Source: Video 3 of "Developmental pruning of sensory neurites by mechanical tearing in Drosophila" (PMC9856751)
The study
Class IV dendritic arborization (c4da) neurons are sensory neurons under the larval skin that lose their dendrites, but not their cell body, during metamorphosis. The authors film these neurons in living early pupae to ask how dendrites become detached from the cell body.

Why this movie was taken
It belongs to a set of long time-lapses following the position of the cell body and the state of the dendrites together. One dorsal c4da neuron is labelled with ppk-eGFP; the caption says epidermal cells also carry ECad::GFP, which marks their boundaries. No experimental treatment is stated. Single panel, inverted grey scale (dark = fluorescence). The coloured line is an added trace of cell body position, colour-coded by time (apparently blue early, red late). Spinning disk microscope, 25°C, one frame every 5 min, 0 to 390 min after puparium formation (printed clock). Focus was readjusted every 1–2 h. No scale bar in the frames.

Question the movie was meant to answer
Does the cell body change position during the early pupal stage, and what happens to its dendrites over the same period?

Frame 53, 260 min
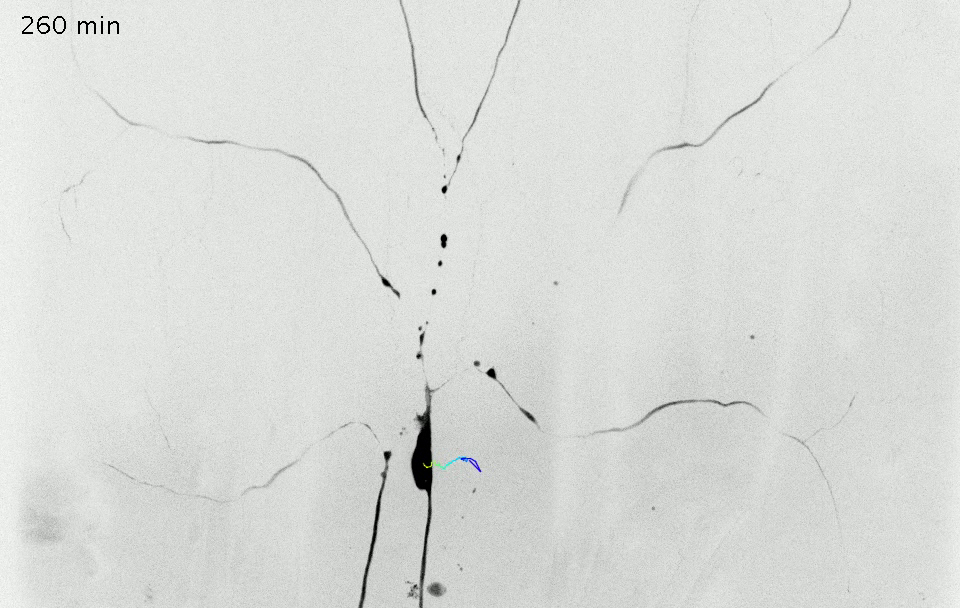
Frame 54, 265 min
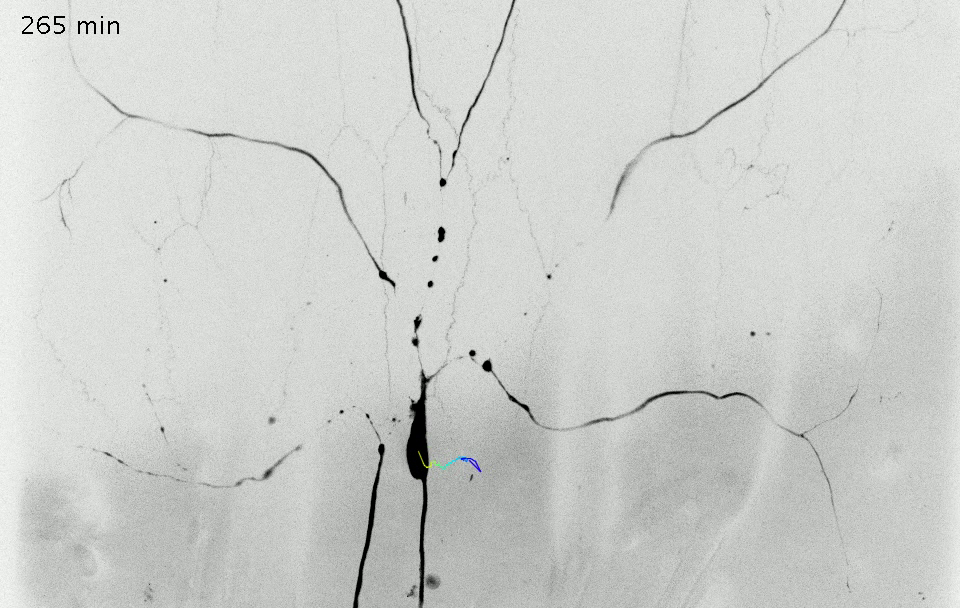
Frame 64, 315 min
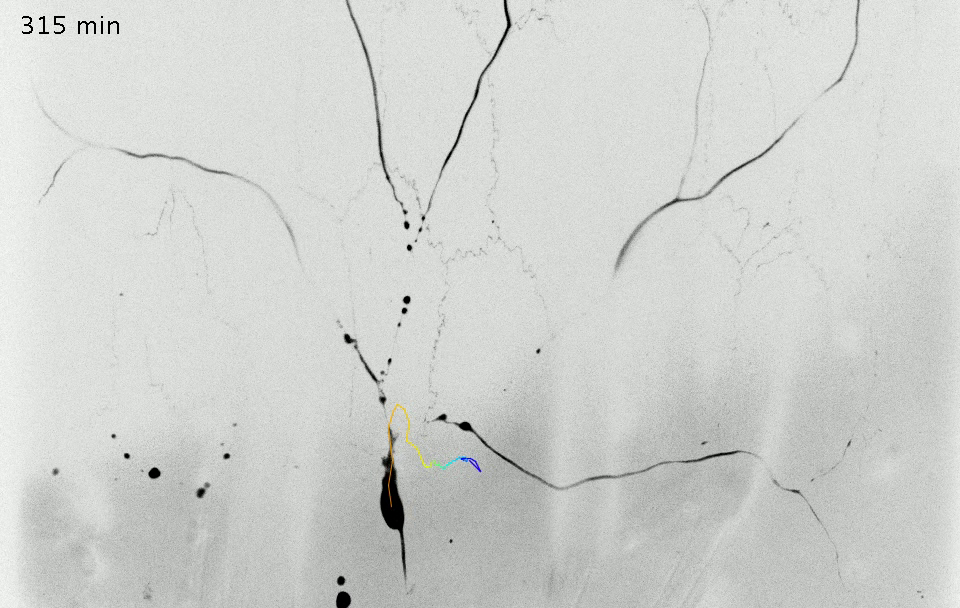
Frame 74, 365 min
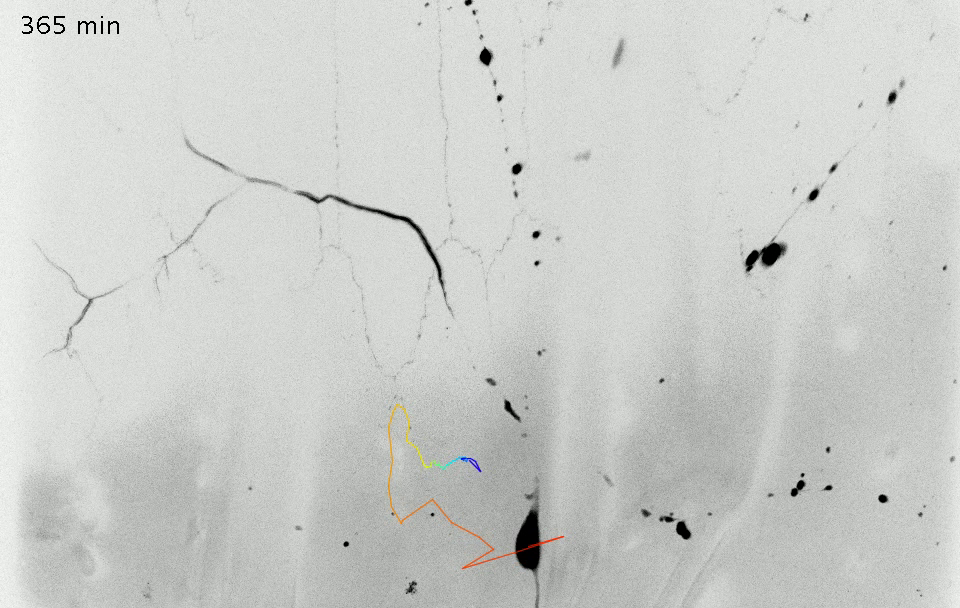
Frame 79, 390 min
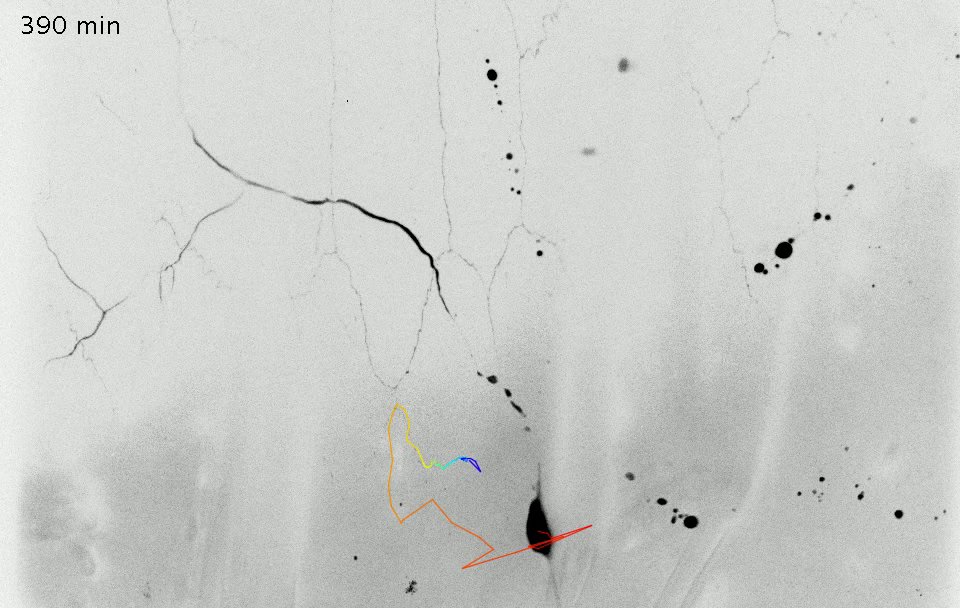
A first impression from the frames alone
Persistent fine lines may be epidermal boundaries rather than surviving terminal dendrites. After 265 min thin, wavy, continuous lines appear. They become more zigzag at 285-320 min, arch between dendrites, and by 365-390 min form V-shaped loops with apparent three-way meetings, while the thick dendrites are droplets. ECad::GFP is present in these animals and larval epidermal borders can be wavy, so some lines could be cell junctions, contrary to my notes' reading of them as terminals. If so, the movie contains the missing epidermal reference: lines that cross near the trunk top at 285 min lie well away from the soma at 390 min, hinting at soma displacement relative to epidermis. Neighbouring c4da terminals remain an alternative.

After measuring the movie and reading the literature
Fine lines are skin-cell borders, as labelled
The thin zigzag lines around the dying dendrites are almost certainly the labelled borders of skin cells; they are visible from the first frame, and in this one animal they show that most of the cell body's large movement between 265 and 325 min is shared with the skin.

The decisive test, separate colours or raw stacks, is not available, and everything measured here comes from one neuron in one animal.

A class IV sensory neuron loses its dendrites in the early pupa while lying under a sheet of large epidermal cells. Are the thin zigzag lines seen late in this movie surviving dendrite tips, or borders of those cells?

They are almost certainly borders. The lines form polygons with three-way vertices, and 3 of 3 vertices followed are already visible at 0, 25 and 125 min. They do not appear at 265 min: the display changes there and one line's contrast jumps from 3.0 to 9.4. The mesh persists while dendrites bead and break. Video 4, the one other opened movie with ECad::GFP, shows the same kind of mesh. Four movies without the named label show none, but are poorly matched controls. The Video 3 legend names the label.

The mesh is therefore a built-in reference, as the first reader suspected, but it argues against late separation. Soma-to-vertex-A distance is 270 px at 0 min, 291 at 285 and 239 at 390. Between 265 and 325 min soma and mesh move together (vertical step r = 0.97). The soma covers 122 px vertically, but only 30 px relative to one mesh patch and 16 px relative to another. Before 265 min steps are too small to correlate. A smaller relative shift is present: soma-to-B distance is 1.11 of its start at 125 min, 1.19 at 285 and 1.08 at 325. The authors report this kind of result with tricellular junctions in Fig. 2C-E, with strengthening after about 5 h; that strengthening is not evident here.

One detail is not described in the text I searched or the figures viewed. Two of three junctions become crinkled. On one, path/chord is 1.00-1.03 early, 1.032 at 265 min and 1.075 at 310 min, rising under constant display, while 10 of 10 thick dendrite segments stay at or below 1.008. Against it: the third junction barely changes, two weak-signal early frames read 1.04-1.08, part of the rise coincides with the display change, and V4 is inconclusive. Compression or slack is only a guess; histoblast junctions are known to fold earlier in development (PMC11175506).

Verdict: the identity of the lines is right and already stated by the authors; late appearance and late separation are not supported.

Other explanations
1. Surviving fine terminals of this neuron or its neighbours (about 3% for the trunk mesh, higher for peripheral segments). For: same channel; c4da dendrites can align with junctions (PMC11075839). Against: closed three-way geometry, persistence through fragmentation, V4 mesh.
2. Lines newly forming at 265 min (<2%). Against: 3 of 3 vertices seen at frames 1, 6 and 26.
3. Waviness from stack motion, noise or the display change (about 10%). For: the jump 1.020 to 1.032 coincides with the display change; weak-line frames can read high (1.082 at 75 min). Against: further rise to 1.075 under constant display, smooth thick dendrites (10 of 10 at or below 1.008), repeated wiggle shape.
4. Large late soma displacement relative to epidermis (about 10%). Against: soma-A 270 px at 0 min and 239 at 390; the lines compared by the first reader at 285 and 390 min do not appear to be the same. Not excluded: rotation, projection effects, or displacement relative to more distant epidermis.

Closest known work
PMC9856751 (source, opened, passages): same label and same reference strategy, so the line identity and the use of junctions as reference are not new. Left over: the epidermal reference is not shown for Video 3, and junction crinkling is not described in what I read.
PMC11175506 (opened, passages): nearest for the crinkling. E-cadherin junctions of histoblasts fold by a buckling-like process in larval life, persisting to pupariation. Differs: histoblasts rather than, by inference, large larval epidermal cells, and earlier stage.
PMC11075839 (opened, passages): c4da dendrites intercalate between epidermal cells at apodemes and can align with junctions. Relevant to the terminal rival only.
PMC3314956 (abstract only): larval epidermal cell migration and apical constriction in the forming adult abdomen; waviness not examined by me.

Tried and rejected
Minimal-cost path on the short B-C edge gave ratios of 1.03-2.27 because masked dendrites and faint signal diverted it; replaced by a strip tracker with straight-line and thick-dendrite controls. Mesh matching failed at some frames (correlation 0.28-0.43 at frames 54, 67, 68); hand-read vertices used there. Step correlation in frames 1-53 is near zero (0.05, -0.12), with relative steps as large as soma steps (3.62 against 3.35 px), so shared movement is claimed only for frames 54-66. Crinkling in V4 was tested and is inconclusive. The third edge in the main movie went against a uniform effect, and a late arm of the V-loop read 1.011-1.037 without trend. An apparent slide of the proximal dendrite fork relative to vertex B (about -48 to about -20 px by 260 min) would disagree with dendrites moving in step with epidermis, but the fork is proximal and beaded; not claimed. Pixels not converted to micrometres.

